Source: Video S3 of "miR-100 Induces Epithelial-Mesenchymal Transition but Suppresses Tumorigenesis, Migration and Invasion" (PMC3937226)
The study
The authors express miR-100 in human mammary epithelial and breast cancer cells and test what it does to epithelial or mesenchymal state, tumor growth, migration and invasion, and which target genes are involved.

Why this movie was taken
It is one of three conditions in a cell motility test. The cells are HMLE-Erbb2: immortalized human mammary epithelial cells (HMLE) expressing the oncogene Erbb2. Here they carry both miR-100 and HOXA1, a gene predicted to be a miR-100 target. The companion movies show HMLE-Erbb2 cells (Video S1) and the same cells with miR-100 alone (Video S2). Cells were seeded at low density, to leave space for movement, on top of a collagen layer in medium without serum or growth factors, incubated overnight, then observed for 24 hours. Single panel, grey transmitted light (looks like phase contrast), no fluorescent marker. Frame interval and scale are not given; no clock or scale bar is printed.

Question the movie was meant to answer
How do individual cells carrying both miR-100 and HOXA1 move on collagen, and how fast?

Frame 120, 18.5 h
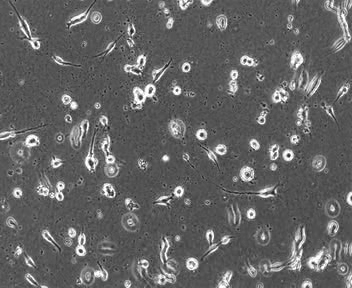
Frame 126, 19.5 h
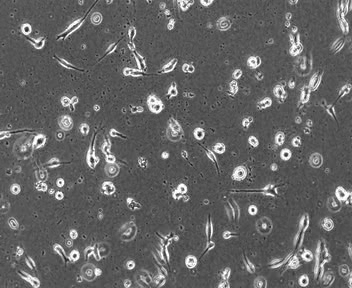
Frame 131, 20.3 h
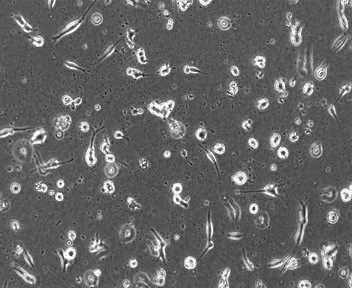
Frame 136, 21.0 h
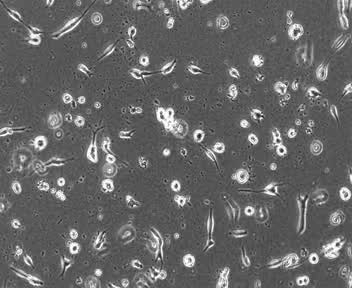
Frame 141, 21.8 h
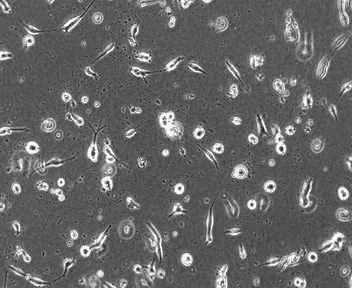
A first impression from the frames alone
A compact cluster of rounded cells travels as a unit, on a nearly straight path, to a ringed cell. Frames: at about 18.4 h two bright round cells and an angular neighbour pack together. The group then shifts in the same direction at each refresh (19.2, 19.5, 20.3, 21.0, 21.8 h) until it lies over the ringed cell by 22.6 h. By eye it covers several round-cell diameters in about 4 h, while the ringed cell and the small debris it passes stay put. The notes describe the cluster changing shape and covering the ringed cell but not its sustained travel. No long leading process is resolved at most refreshes. Inference: this is collective movement of weakly spread cells, by cluster contraction, amoeboid-like crawling or traction through the gel. That differs from the single-spindle mode the summary calls dominant. Chance motion toward the ringed cell cannot be excluded from one event.

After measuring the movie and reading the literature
One cell group merges as the gel contracts
In one event, a pair of rounded breast epithelial cells travels about four cell widths in a nearly straight line, is joined by one and probably two more cells, and ends over an out-of-focus neighbour, while specks in the collagen around the meeting point shift inward; what drives this was not tested.

Late in the miR-100 + HOXA1 movie, two bright, rounded cells meet and set off down and to the right. The file has 31 distinct images about 46 minutes apart. Over six refreshes the group's centroid travels 45.5 px, about four round-cell diameters, with straightness 0.97, against 1-2 px of field drift. The travel is real. It is one event, and a few single cells in the same movie go as far and as straight (3 of 557 windows).

The first description needs three corrections. The group is not a fixed unit: a third cell joins by frames 131-135 and a fourth lobe appears over the ringed cell. The "angular neighbour" is mostly stationary debris. The ringed target seems to be a still, out-of-focus ring plus a former spindle cell that gathered over it; a tip points from there toward the cluster one image before they touch. These are readings by eye, and a texture score did not help.

Third, debris does move. Of 22 specks around the meeting point, 19 shift inward, by 2.5 px on average. None of 20 earlier windows of equal length at that place comes near this (maximum 0.69 px). The gel moves at most about 5 px, so it does not carry the cluster.

Why the cells gather is untested. The most likely account is that the pair crawls, meets cells that reach toward it, and that the cells pull on the collagen as they gather. Chance meeting of a crawling pair is a serious rival, because 20 px of travel precede visible contact. Guidance through the gel before contact is not supported: the inward shift up to that point, 1.75 px, is no larger than earlier fluctuation (1.80 px).

Nor can this be widened to clusters in general. At other large objects, convergence of 2 px or more occurs in 0 of 18 cases in this movie, 1 of 36 in the control and 0 of 42 with miR-100 alone, while 13 of 430 empty spots in this movie reach it. The event was also chosen before its centre was placed.

The authors already describe rapid collective movement of clusters in the control (Video S1); Fig. 5C plots only individual speeds. Reaching, touching and pulling together is published for tumorigenic cells in Matrigel, and contraction of collagen that attracts cells is published for other cell types. What is left is one small example. Beads, nuclear labels and images every few minutes, with gatherings counted in replicate fields, would show whether the gel moves first.

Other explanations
1. Autonomous crawling of a compact pair that meets the other cells by chance: fits the steps before contact and the authors' S1 report; does not require gel pull. About 35%, and it may well account for the first half even if rival to the second. 2. Passive carriage or drift: gel shift at most about 5 px, drift 1-2 px, nearby round cell at (221,148) only 3 px by img28. About 3%. 3. Centroid illusion from cells entering: rejected for img22-25, contributes to img26-29 because cells join. About 5%. 4. Chemical attraction or clearance of a dying ringed cell: not testable. About 2% as sole cause. Chance or selection for the convergence: the event was chosen first and its centre placed afterwards; 13 of 430 empty-gel points in S3 also reach 2 px; 0.75% of 1,738 overlapping grid windows equal or exceed it, several of them elsewhere and higher (up to 6.4 px); best-fit centres in S1 (3.8 px) and S2 (3.4 px, 8 specks) are as large.

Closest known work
Nearest, opened: PMC4366230 (Scherer 2015): tumorigenic cells coalesce when facilitator/probe cells reach out, touch and contract, pulling a small aggregate (centroid tracked) to a larger one. Same: reach, touch, gather. Differs: 3D Matrigel, after over 100 h, large aggregates; here a few cells on top of collagen, and no pulling cable is seen before contact. Opened in part: PMC6478854, contracting myofibroblasts deform collagen gels (surface beads) and attract macrophages; differs in cells, range and control of cause. PMC3972096, human breast cells in collagen pull and align fibres, and tension lets structures merge. Source PMC3937226: cluster movement in the control. Abstracts only, in search results: PMC5338862, PMC11717197, PMC9424768. Left as new: a single small-scale example with an inward shift of gel specks in miR-100 + HOXA1 cells; no new principle.

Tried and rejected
Whole-field drift, repeated frames, fixed-membership illusion before img26, and passive carriage. Unfiltered speck matching put false vectors on cells; redone with outlier rejection, then chained and back-checked tracking. Dropped claims: convergence starting before contact (inconclusive); convergence as something clusters do in general (0 of 18 other S3 objects, 1 of 36 S1, 0 of 42 S2). Unfavourable results kept: other reference images at this place gave -2.44 to 1.63 px before the event with the less strict tracker, and a fit from img20-24 gave up to 3.7 px at (185,155), south-east of the cluster, at the start of its travel. Texture score for the cell over the ring uninformative. Automatic linking did not recover this event as a straight large-object window, as the segmentation merges it with debris and ring.

